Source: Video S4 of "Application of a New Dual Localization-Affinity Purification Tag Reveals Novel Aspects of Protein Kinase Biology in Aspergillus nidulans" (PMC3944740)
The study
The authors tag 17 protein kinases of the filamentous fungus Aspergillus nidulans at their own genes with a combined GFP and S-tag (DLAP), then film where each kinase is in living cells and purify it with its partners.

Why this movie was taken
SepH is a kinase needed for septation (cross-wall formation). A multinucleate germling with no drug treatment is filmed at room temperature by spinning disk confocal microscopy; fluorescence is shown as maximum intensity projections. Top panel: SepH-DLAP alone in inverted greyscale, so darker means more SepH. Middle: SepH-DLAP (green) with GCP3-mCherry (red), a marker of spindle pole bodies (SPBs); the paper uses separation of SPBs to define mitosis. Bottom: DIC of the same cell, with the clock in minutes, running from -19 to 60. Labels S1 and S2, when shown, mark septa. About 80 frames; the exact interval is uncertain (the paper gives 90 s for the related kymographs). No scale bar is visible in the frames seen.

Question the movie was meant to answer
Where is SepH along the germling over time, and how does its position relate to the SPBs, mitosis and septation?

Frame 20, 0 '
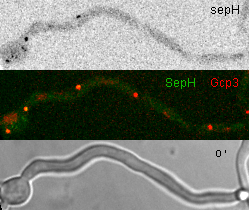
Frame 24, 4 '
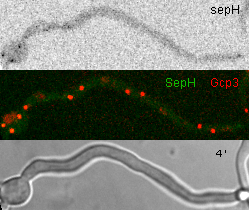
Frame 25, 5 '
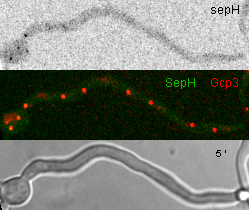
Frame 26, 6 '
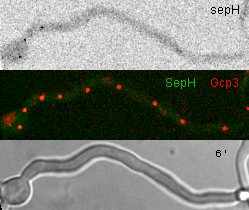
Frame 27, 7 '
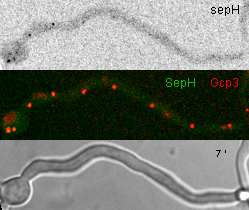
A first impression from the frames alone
SepH loading in mitosis is graded from the conidial end although the nuclei divide nearly together. SepH is strong on the conidial and neck SPBs, weaker on the next pair and not convincing on the two most distal pairs, although all GCP3 spots split at about the same time. The same bias returns after mitosis, before either septum is visible. A common cytoplasm and shared mitotic signal would not by themselves predict this. Possible causes, all inference, are SPB age or inheritance, cortical cues at future septation sites, or a basal gradient of a recruiting or inhibiting factor. Lower detection in the distal tube is possible, but GCP3 is bright there.

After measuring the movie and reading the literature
Septation kinase favours spore-end spindle poles (already reported)
In one fungal cell whose five nuclei divide almost together, the septation kinase SepH clearly loads onto the spindle poles of the three nuclei nearest the spore and barely or not at all onto the two nearest the tip; this is real, and the source paper already reports it in 29 of 31 cells.

Hyphal tip cells of Aspergillus nidulans hold several nuclei that divide almost together, yet cross-walls form only at some places. SepH, a kinase needed for septation, might help mark them. The first reader saw SepH on spindle pole bodies (SPBs) near the spore but not near the tip.

Three limits come first. This is one cell with five nuclei. The GCP3 marker is clipped in the movie, so a true SepH/GCP3 ratio cannot be measured. And neither other movie opened shows SepH, so replication rests on the paper's figures and counts.

Within those limits the observation holds. In frames 20-28, SepH exceeded the cut-off in 24 of 34 SPB measurements on the three basal nuclei and in 0 of 33 on the two tip-side nuclei, although GCP3 was bright at all of them. Adding half of a strong basal SepH spot to distal SPBs brought 84% of them over the same cut-off; at a quarter strength only 28%, though the mean clearly rose. Strong loading is therefore excluded at the tip side, weak loading is not. One fourth-nucleus SPB came close in frame 27 (35 against 37), and the authors mark it as positive. The pattern is not a smooth fall from the spore: the neck SPB was brightest at onset. After mitosis and before the first septum label, 21 of 29 measurements in the basal tube were positive against 1 of 44 further out, while the conidium was much weaker than in mitosis.

The source paper reports this as a main conclusion. Figure 12 shows this cell with arrowheads, a kymograph and foci counts. The text gives the bias in 29 of 31 mitotic cells, and Figures 13, 14 and S4 show further cells.

The cause is inferred. The authors weigh SPB affinity against lack of time to spread. SepH did not spread to tip-side SPBs during a prolonged arrest in 14 of 15 germlings, which suggests low affinity of those SPBs. I favour poor recruitment at tip-side SPBs (about 70%), but the arrest also removes SepH from basal SPBs, and SPBs further along can load on exit, so affinity is unlikely to be fixed. A local supply from basal SepH foci remains possible, although the third nucleus loads with no bright foci detected nearby. SPB age and cortical cues, named by the first reader, are untested.

In Neurospora, related kinases are described as constitutively on SPBs. The present finding is correct but ordinary for this scan: already shown, counted and discussed by the authors. What this check adds is only a score per SPB and a detection limit.

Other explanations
Not exclusive of one another.
1. Basal non-SPB foci as a local SepH source: about 30%. For: in G2, bright maxima 2.6 per frame in conidium/neck (x<33), 0.29 at x 33-65, none beyond. Against: third nucleus loads with none detected at x 65-108.
2. Too little time to spread: about 10%. For: late loading at x~114 as mitosis ends. Against: the 14 of 15 arrest result, with the caveat above.
3. Detection or focus loss distally: about 5%. For: GCP3 clipped, 8-bit display, weak loading could be missed. Against: spike-in, diffuse SepH present, other cells.
4. SPB age or inheritance: about 10%, untested. Both sister SPBs load in several basal cases, but that does not address age between nuclei.
5. Cortical or future-septum cues: untested; the authors report SepH on the basal side of the coming septum in 19 of 20 cells in G1, a correlation.
6. Chance overlap with foci: under 2% overall, but appreciable within the crowded conidium (null p99 about 67).

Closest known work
PMC3944740 (opened; source and nearest): same finding, same cell, with population counts and a mechanistic test. Left as new: only per-SPB scores and the spike-in limit, no new biology.
PMC3804505 (opened, passages): Neurospora SIN kinases constitutively on SPBs, cell-cycle independent; differs.
PMC5951981 (opened, passages): Aspergillus nidulans SidB-MobA at SPBs and septa; no positional bias in passages read.
PMC6592577, PMC11774030: search openings only, SepH genetics and stress signalling.

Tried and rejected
Smooth gradient from the conidium: not supported (neck brightest, fall after third nucleus). SepH/GCP3 ratio: dropped as a measure because GCP3 is clipped; my first report leaned on equal GCP3 too much. Its per-nucleus table also stopped at frame 26 and so left out the frame-27 fourth-nucleus spot; frames 20-28 are now used. Duplicate frames, panel offset: none. Replication of SepH in other movies: impossible in the two opened; Video S2 not opened (listed as GFP-tubulin and histone). CkiA in Video S3 as control: both visible nuclei carry foci, but two nuclei and benomyl make it weak.

